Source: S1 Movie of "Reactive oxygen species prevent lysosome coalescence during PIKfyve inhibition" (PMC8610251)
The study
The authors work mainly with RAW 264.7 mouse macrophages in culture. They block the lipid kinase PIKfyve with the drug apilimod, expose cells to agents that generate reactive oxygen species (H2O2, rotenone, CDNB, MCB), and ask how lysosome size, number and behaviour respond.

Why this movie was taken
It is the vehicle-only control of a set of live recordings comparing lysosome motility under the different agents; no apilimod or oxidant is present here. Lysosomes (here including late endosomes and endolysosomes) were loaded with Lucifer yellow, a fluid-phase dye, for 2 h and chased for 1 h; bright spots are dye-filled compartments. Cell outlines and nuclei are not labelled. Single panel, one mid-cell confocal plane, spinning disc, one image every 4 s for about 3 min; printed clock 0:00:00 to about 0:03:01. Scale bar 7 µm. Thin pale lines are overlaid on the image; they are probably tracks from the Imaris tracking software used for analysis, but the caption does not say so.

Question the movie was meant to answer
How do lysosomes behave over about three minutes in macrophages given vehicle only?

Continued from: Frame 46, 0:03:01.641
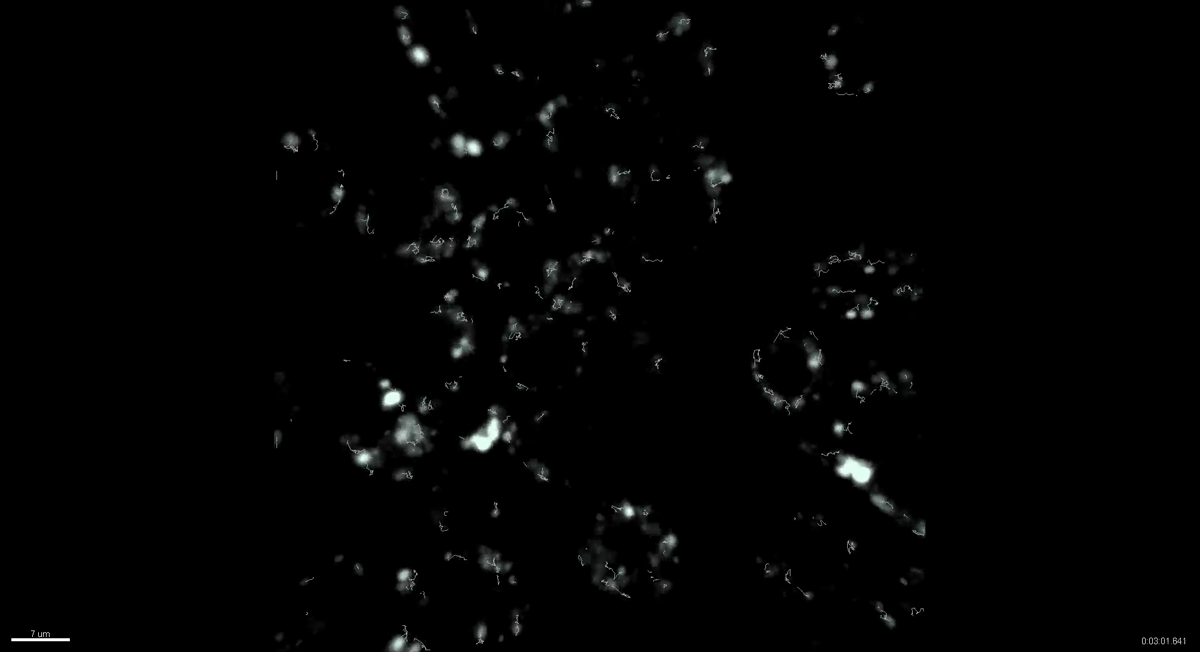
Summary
Macrophages load lysosomes by taking up fluid, here marked with Lucifer yellow. From other work, kinesin and dynein move these compartments along microtubules, fusion and fission remodel them, and PIKfyve activity supports fission [PMC9304791]. Without drug or oxidant, the lysosomes began as many separate compartments and remained so for three minutes. Over any 24 s most moved less than a micrometre; over the whole recording, about nine in ten of those that could be followed throughout stayed within 2 µm.

Regrouping came in bursts. One cluster formed a row of about five beads by 48 s, folded into a compact mass between about 56 and 72 s, paused, then became lumpy and elongated between about 141 and 153 s. Contacts also ended: one lysosome left a bright mass in the perinuclear ring from about 52 s and slid roughly 2 µm along it, and a pair in a small arc touched from about 73 s and parted between 101 and 105 s. One of that pair then ran about 3 µm, mostly between 125 and 137 s at about 0.2 µm/s. A thin thread, probably a tubule, bridged two lysosome groups from about 153 s to the end. A very bright two-lobed body gained a third lobe between 174 and 178 s, probably through a focus change or rolling. No giant vacuole formed, and neither full fusion nor fission was unequivocally resolved.

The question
In vehicle-only macrophages, lysosomes are mostly confined, with bursts of local regrouping and rare directed runs, and the population shows no obvious coalescence. The movie answers this clearly for general motility: most lysosomes of the perinuclear ring stay along it from 0 to 181 s although one slides, the cluster changes between 48, 117 and 153 s, and the run occurs between the 117 and 137 s notes. It answers only partly for remodelling, because one dye in one plane cannot separate docking, fusion and focus changes, and a control alone cannot show what apilimod or oxidants change.

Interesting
1. The bead row folded within seconds. Lysosomes could share a microtubule or be gathered by dynein, although cytoplasmic movement could do the same. The folding is clear; its cause is a guess. Imaging labelled microtubules with and without acute dynein inhibition would test it.

2. Touching lysosomes often kept separate lobes, and the arc pair met, stayed together for about half a minute and parted. Docking may often end without full fusion, and some contacts could be kiss-and-run. I am fairly sure of the meeting and parting, less sure of identities through the contact or of any exchange. A membrane marker, two sequentially loaded dyes and fast volume imaging would distinguish docking, kiss-and-run and simple overlap.

3. Very bright and dim lysosomes coexisted throughout, even as neighbours. Content mixing may be slow over three minutes, or compartments may differ in volume or dye delivery. The contrast is clear, but focus contributes. Volume imaging, with photobleaching of single lysosomes to watch for recovery from neighbours, would test mixing.

4. The thread, about 4 µm long, could be a lysosomal tubule pulled out by motors, and tubules could be one route to fission. Its persistence is clear; its identity is probable only. A membrane marker and a microtubule label would test it.

